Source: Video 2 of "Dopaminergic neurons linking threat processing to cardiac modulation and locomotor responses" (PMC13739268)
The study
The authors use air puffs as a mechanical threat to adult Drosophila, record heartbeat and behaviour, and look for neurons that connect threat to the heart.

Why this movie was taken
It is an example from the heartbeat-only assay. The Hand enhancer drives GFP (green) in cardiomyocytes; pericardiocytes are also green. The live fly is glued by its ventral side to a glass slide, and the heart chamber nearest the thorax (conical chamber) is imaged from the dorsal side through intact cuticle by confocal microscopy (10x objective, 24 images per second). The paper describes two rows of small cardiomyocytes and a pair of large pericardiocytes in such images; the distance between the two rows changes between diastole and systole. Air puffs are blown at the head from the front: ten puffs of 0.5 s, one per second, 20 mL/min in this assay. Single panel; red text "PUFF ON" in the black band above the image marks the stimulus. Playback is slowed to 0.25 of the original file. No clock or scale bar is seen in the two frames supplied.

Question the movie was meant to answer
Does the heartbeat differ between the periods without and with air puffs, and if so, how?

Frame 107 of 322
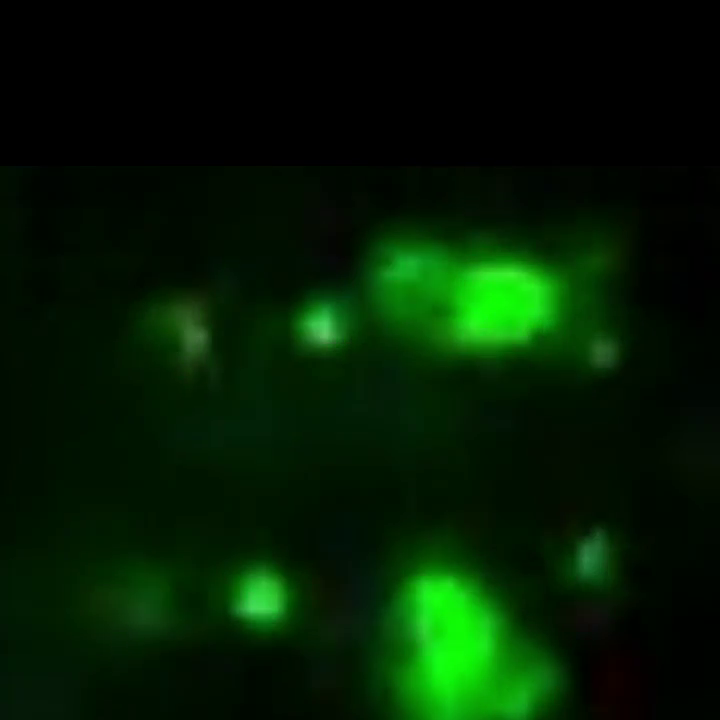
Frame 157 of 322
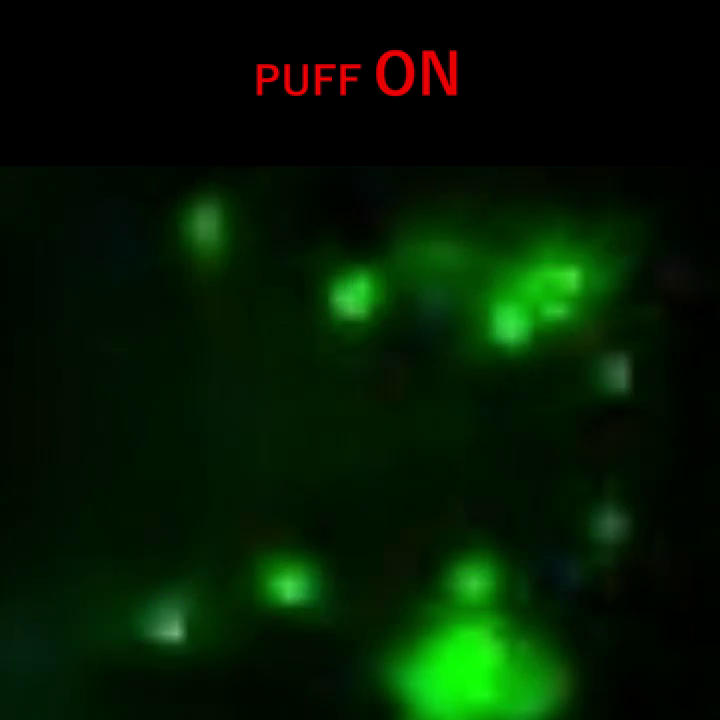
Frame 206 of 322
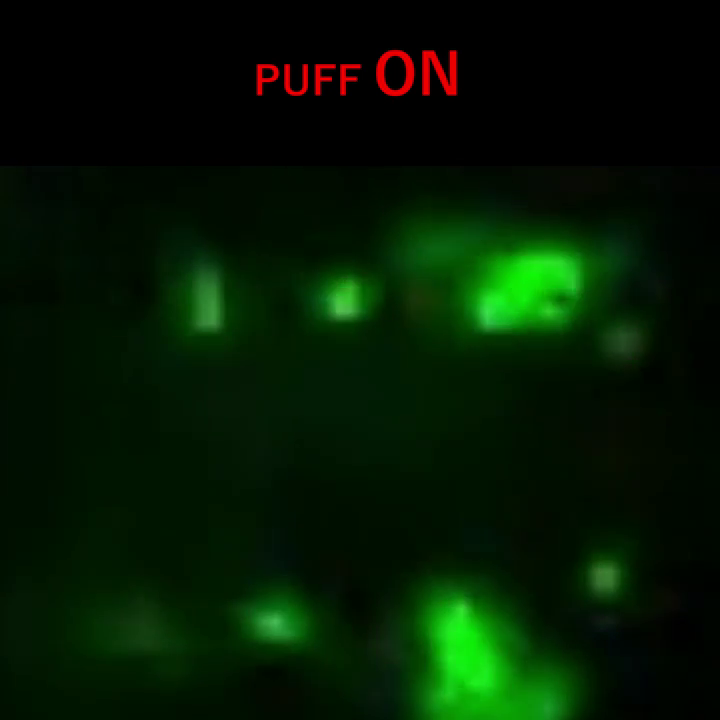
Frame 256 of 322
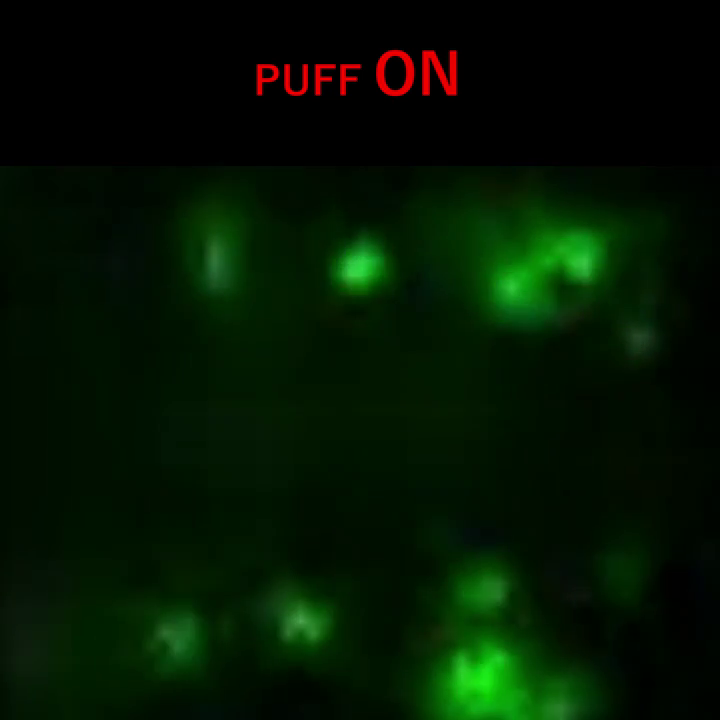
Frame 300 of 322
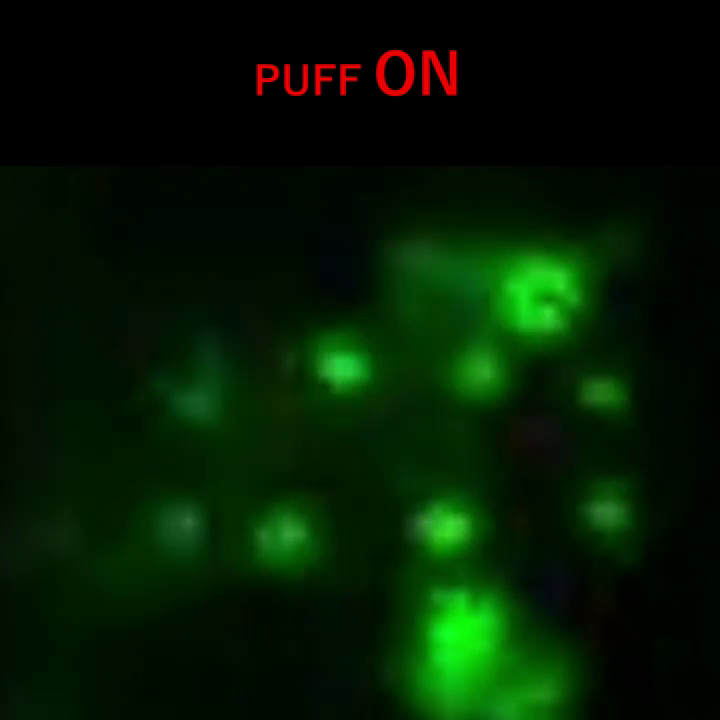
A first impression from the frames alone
The contraction wave reverses direction in short bouts during the puffs. Seen: in my beat-by-beat notes all 27 baseline beats start at the open end, but 14 of 23 puff-period beats start at the pericardiocyte end, in five runs of one to four beats. In frames 188 and 248 the pericardiocyte-end pair is strongly closed while the open end is still wide, a shape absent from sampled baseline systoles. Known: fly hearts have anterior and caudal pacemakers and reverse spontaneously. Inference: the puffs tip the competition between pacemakers, so a threat would change flow direction as well as rate. A mean heart rate would miss this.

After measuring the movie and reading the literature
Puffs come with brief reversals of fly heartbeat
In this one fly, all 27 heartbeats before the air puffs close from the same end of the imaged chamber, but 14 of 23 beats during the puffs close from the other end, in five short runs that recur once a second, the stated puff rate.

What could not be tested comes first: there is no sham puff, no long puff-free recording, no marker for single puffs and no second Hand-GFP fly. The cause is therefore open. What can be tested holds.

The fly heart is a tube that squeezes as a travelling wave, and flies are known to reverse that wave. After removing repeated frames, I tracked two cardiomyocyte pairs at the open end of the chamber and one pair beyond the pericardiocytes, and scored which end leads each beat. Before the puffs, 0 of 27 beats are reversed. During them, 14 of 23 are, in runs of 3, 3, 4, 3 and 1, and both open-end pairs agree on every beat. Single frames show the far pair shut while the open end gapes, then the converse; baseline beats do the opposite. A noisier second score contradicts the sign in three of 50 beats and is mixed in five, without changing the totals by more than one.

The runs recur once a second, the stated puff rate. Thirteen of 14 reversed beats fall 0.2-0.6 s into the nominal cycle; none of seven later beats is reversed (shuffle p=0.0018). This analysis was chosen after seeing the traces and rests on five cycles. One run begins earlier than the rest and the last is a single beat.

Mean rate falls about 12%, near the paper's 10%, yet reversed runs beat faster than baseline (6.4 against 5.4 Hz). Most extra time lies in intervals at direction changes, and some in forward beats. A pause alone is not enough: it precedes four of five runs, and three other long intervals end in forward beats.

A change of leading pacemaker fits best. But the open end is over-filled before all five runs and the tissue shifts after onset, so a stretch or startle contraction could trigger the far end; against that, over-filling also precedes three forward beats. The movie does not show which end faces the head, nor hemolymph flow.

The other puff recording, Video 1, showed no flip, with a measure not validated there. The paper's passages that I read do not mention beat direction, and its detector discards position along the tube; its figures could not be viewed. The nearest opened paper, PMC2944847, covers spontaneous mosquito reversal and cites neural control of direction in Drosophila. Left as new is the recurrence at puff rate, in one fly. The authors could settle it by rescoring their existing Hand-GFP recordings for wave direction.

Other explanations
1. Spontaneous reversal that happened in the second half: reversal is known in Drosophila, and 5 s of baseline cannot exclude it. Against: 0/27 baseline beats and 1 s recurrence (p=0.0018). About 0.15.
2. Mechanical trigger: puff pressure or an abdominal startle displaces hemolymph and stretches the chamber, provoking beats from the far end. For: the open end is wider than any baseline frame (L1 411-471 against a maximum of 359 px) before 5 of 5 runs, and tissue shifts about 20 px after onset. Against: similar over-filling (about 387-411 px) precedes forward beats at 239, 266 and 276. Not excluded; about 0.3.
3. Tilt, focus or scan skew: a constant skew or lasting shift cannot alternate sign beat by beat; baseline-like forward beats return at 172, 179, 205, 239, 266, 288. Under 0.05.
4. Alias or repeated frames: repeats removed; order visible within single systoles. Under 0.03.
5. Tracking error: the first tracker did lock onto a pericardiocyte; corrected and overlaid. Under 0.03.

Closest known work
Nearest opened: PMC2944847 (keyword passages). Mosquito hearts alternate direction spontaneously and abdominal contractions are tied to heart direction; its introduction states that CCAP and glutamate regulate anterograde and retrograde rhythms in Drosophila, and cites Wasserthal 2007 on periodic reversal in Drosophila. Same: reversal exists and is under neural influence in flies. New here: runs of 1-4 beats recurring at the puff rate, in one fly.
PMC13542457 (keyword passages): mosquito reversals about 9 per min, raised by infection; no threat, no time locking.
PMC13739268 (source, keyword passages): same movie, about 10% deceleration; no beat direction found.
PMC3713048 (abstract opening only): triethylamine reduces anterograde beating in mosquitoes.
PMC4758921 (abstract opening only): optogenetic pacing of larval hearts.
Not found, not read: Barrios 2021 (visual threat slows the fly heart), Dulcis and Levine 2003/2005, Wasserthal 2007. Any of these could already describe stimulus-evoked reversal.

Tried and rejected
First tracker followed a pericardiocyte in the far column; discarded. A full-resolution run returned nothing. Centroid lag as order score: noisier, disagreements listed, same phase result. Bright-field direction in Videos 1, 4, 5: inconclusive, Video 1 without a flip. Video 3 (brain calcium) was not opened because it does not show the heart.

